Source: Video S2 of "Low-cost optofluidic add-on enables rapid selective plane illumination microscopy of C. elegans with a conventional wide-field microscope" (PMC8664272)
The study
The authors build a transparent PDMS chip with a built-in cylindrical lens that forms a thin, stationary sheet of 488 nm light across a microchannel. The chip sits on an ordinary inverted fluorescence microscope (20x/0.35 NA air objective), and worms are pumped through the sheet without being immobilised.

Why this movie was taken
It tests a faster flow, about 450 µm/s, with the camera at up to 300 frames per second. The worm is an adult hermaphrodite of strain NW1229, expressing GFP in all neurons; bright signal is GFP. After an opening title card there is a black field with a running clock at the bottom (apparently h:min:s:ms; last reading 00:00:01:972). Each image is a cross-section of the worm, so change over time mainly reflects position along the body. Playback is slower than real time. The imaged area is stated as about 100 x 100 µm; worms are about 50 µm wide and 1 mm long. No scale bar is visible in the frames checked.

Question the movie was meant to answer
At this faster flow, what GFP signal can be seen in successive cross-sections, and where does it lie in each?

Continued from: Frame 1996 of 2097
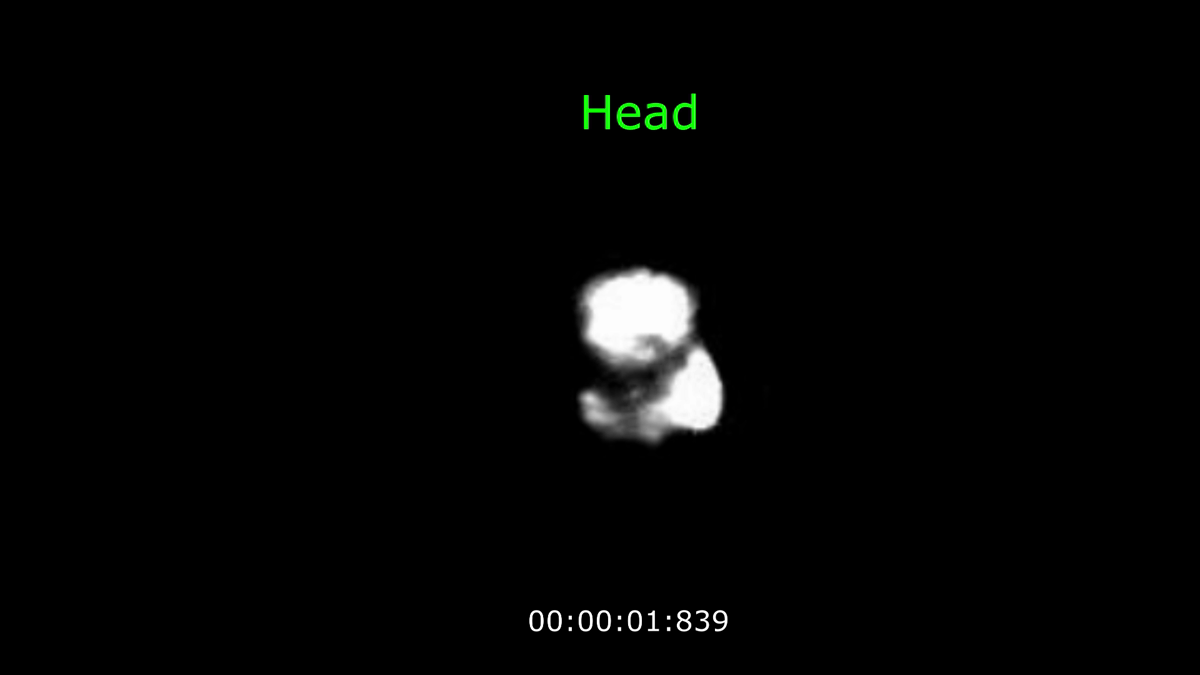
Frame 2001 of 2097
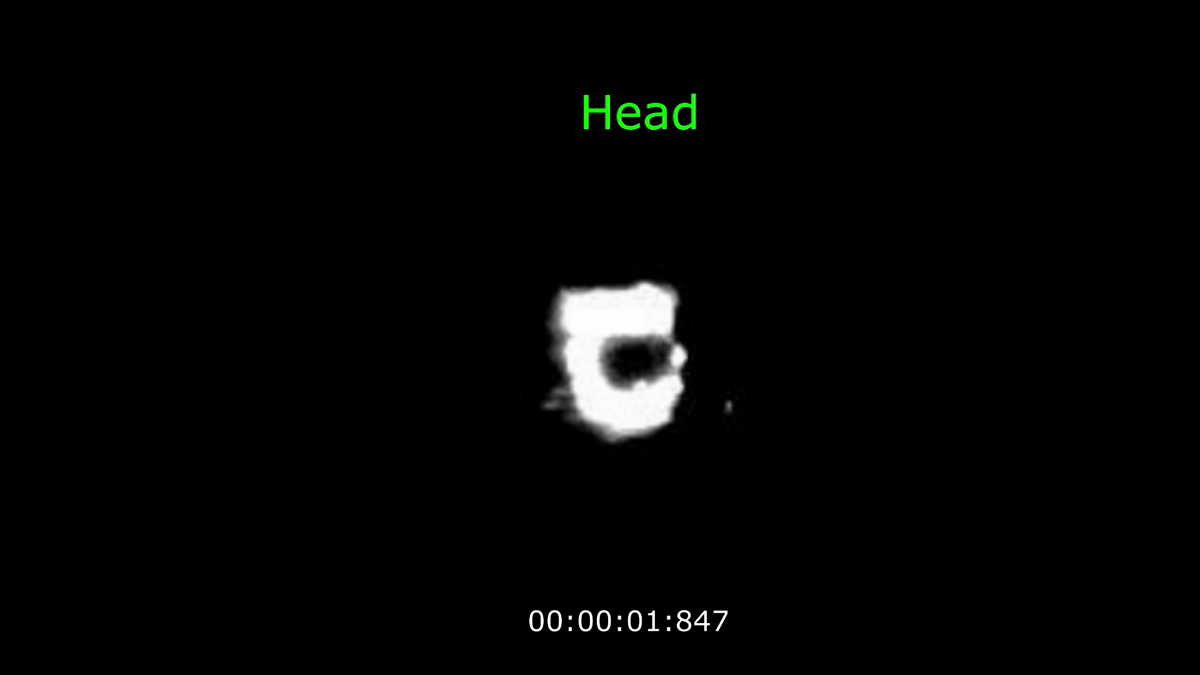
The worm's head neurons now form a nearly complete collar around the pharynx, which fits the sheet reaching the nerve ring, where axons from many head neurons meet in a neuropil. Only about 4 µm of body has passed, yet the separate masses have become a thick C-shaped GFP band, about 21 by 25 µm, around a dark core of roughly 11 by 8 µm. That core fits the narrow isthmus of the pharynx, mostly muscle and unlabelled here. Saturation merges neighbours, so tightly packed ganglion cells could contribute to the band.

The weakly labelled side has filled in while the opposite side has opened, leaving a spot about 4 µm across in the gap. A roll that large in 8 ms seems unlikely; an obliquely cut ring, or ganglia staggered along the body, is more plausible. The 3 µm or so sideways shift suggests some head movement. A faint dot 7 µm outside the collar could be a process near the body wall, or scatter.

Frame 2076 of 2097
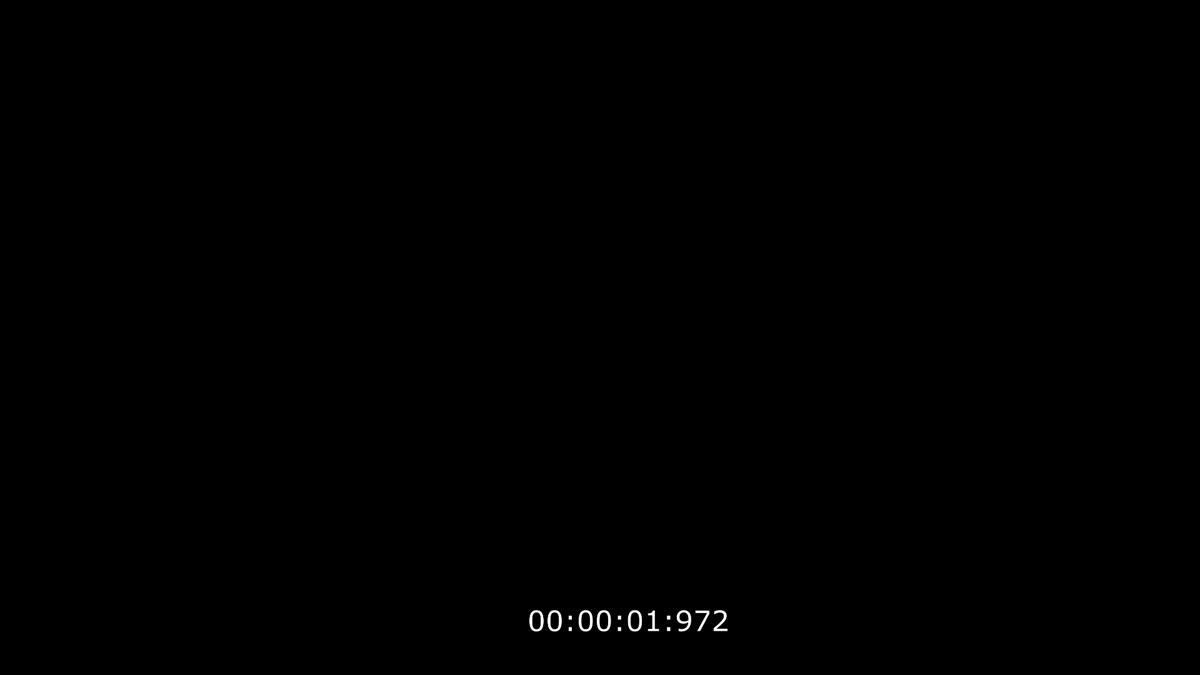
The worm's head neurons give way to the thin sensory processes they send toward the nose, but the recording stops before the nose is seen to leave. By 1,864 ms the collar has opened into two unequal masses, perhaps cells of the anterior ganglion, joined only by dimmer signal on one side. By 1,889 ms only a few spots remain, so the densest tissue passed in under 20 µm.

At 1,914 to 1,931 ms roughly eight foci keep much the same arrangement around a dark centre, as bundles of labial, cephalic and amphid dendrites around the anterior pharynx should; a similar ring of spots is labelled sensory dendrites in the paper's slower movie. From 1,939 ms the foci draw out into streaks, and by 1,956-1,964 ms these converge into a bright fan some 30 µm long, probably processes gathering near the nose tip, tilted into the sheet or smeared by motion. At 1,972 ms the whole image has been replaced by blank black while signal was still strong, so that emptiness marks the end of the clip, not the nose leaving.

Collar to last signal spans about 53 µm at 450 µm/s, about half the known ring-to-nose distance. If the converging fan is the tip, the head probably sped up or tilted; otherwise some of the head was simply not shown.

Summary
The worm's nervous system concentrates cell bodies at the two ends and joins them with thin longitudinal tracts. NW1229 fills these neurons with GFP, so as the worm passes tail first through the sheet, changes in signal report body position and posture, not neural activity or new expression. Tail neurons, perhaps lumbar ganglia, appear from 65 ms, are brightest at 81-90 ms and are mostly gone by 98 ms. From about 100 to 1,700 ms, two foci on opposite sides, usually 42-54 µm apart, mark the probable nerve cords. One stays compact for long stretches; the other is broad and intermittent. Lateral tracts run between them from about 232 to 1,340 ms, with gaps, and a lateral cell body with a process peaks near 985 ms. At 1,646 ms a probable left-right pair of lateral neurons appears. Near 1,770 ms the compact cord gives way to a bright oval, perhaps the retrovesicular ganglion. By about 1,840 ms dense neurons surround a dark centre, probably the pharynx. This collar breaks up by 1,864 ms into scattered foci, probably sensory processes, which converge by 1,964 ms, where the recording ends.

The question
The movie answers this partly. Regional differences are clear: separate foci in the tail (frame 951), mainly peripheral spots in the trunk (frames 1001 and 1496), and a saturated collar around a dark core in the head (frame 2001). Frame 2076 is blank because the clip has ended; the nose is not seen to leave. GFP at 450 µm/s therefore resolves the probable cords, some lateral tracts, a few lateral cell bodies and the head neuropil region. Individual neurons cannot be identified. Ventral and dorsal are not marked, but the compact cord is probably ventral: it carries a doublet and swellings, leads into the bright oval, and resembles the cord labelled ventral in the paper's slower movie. The broad focus lies on a side that is blurred in all three movies and is cropped at the image edge. No body outline is visible, saturation merges head cells, and absolute sizes may be about 1.5 times larger, because the slower movie gives the same view a different scale bar.

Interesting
First, the line between the cords turns about 20° from 207 to 240 ms and about 12° from 1,228 to 1,362 ms. The worm may roll, or may carry a fixed twist through the sheet. The turning is fairly secure, its cause is not; imaging two body levels at once would separate them.

Second, a round lateral body, brightest at 985-993 ms and nearly gone by 1,019 ms, joins the lateral tract by a curved process roughly 410 µm from the first tail cells, near mid-body. Just ahead of it, at 1,019-1,069 ms, the compact cord and a neighbouring tract part and rejoin. A neuron is likely, CAN only a guess, and a detour around the vulva is a guess too; a CAN-specific red marker and brightfield imaging of the vulva would test them.

Third, collar to last signal spans about 53 µm at the stated speed, about half the known ring-to-nose distance. The head may speed up as the tapering body loosens in the channel, or tilt, or the clip may stop short of the tip. Uniform speed is therefore doubtful but not disproved; tracking the worm in brightfield during a complete transit would test it.

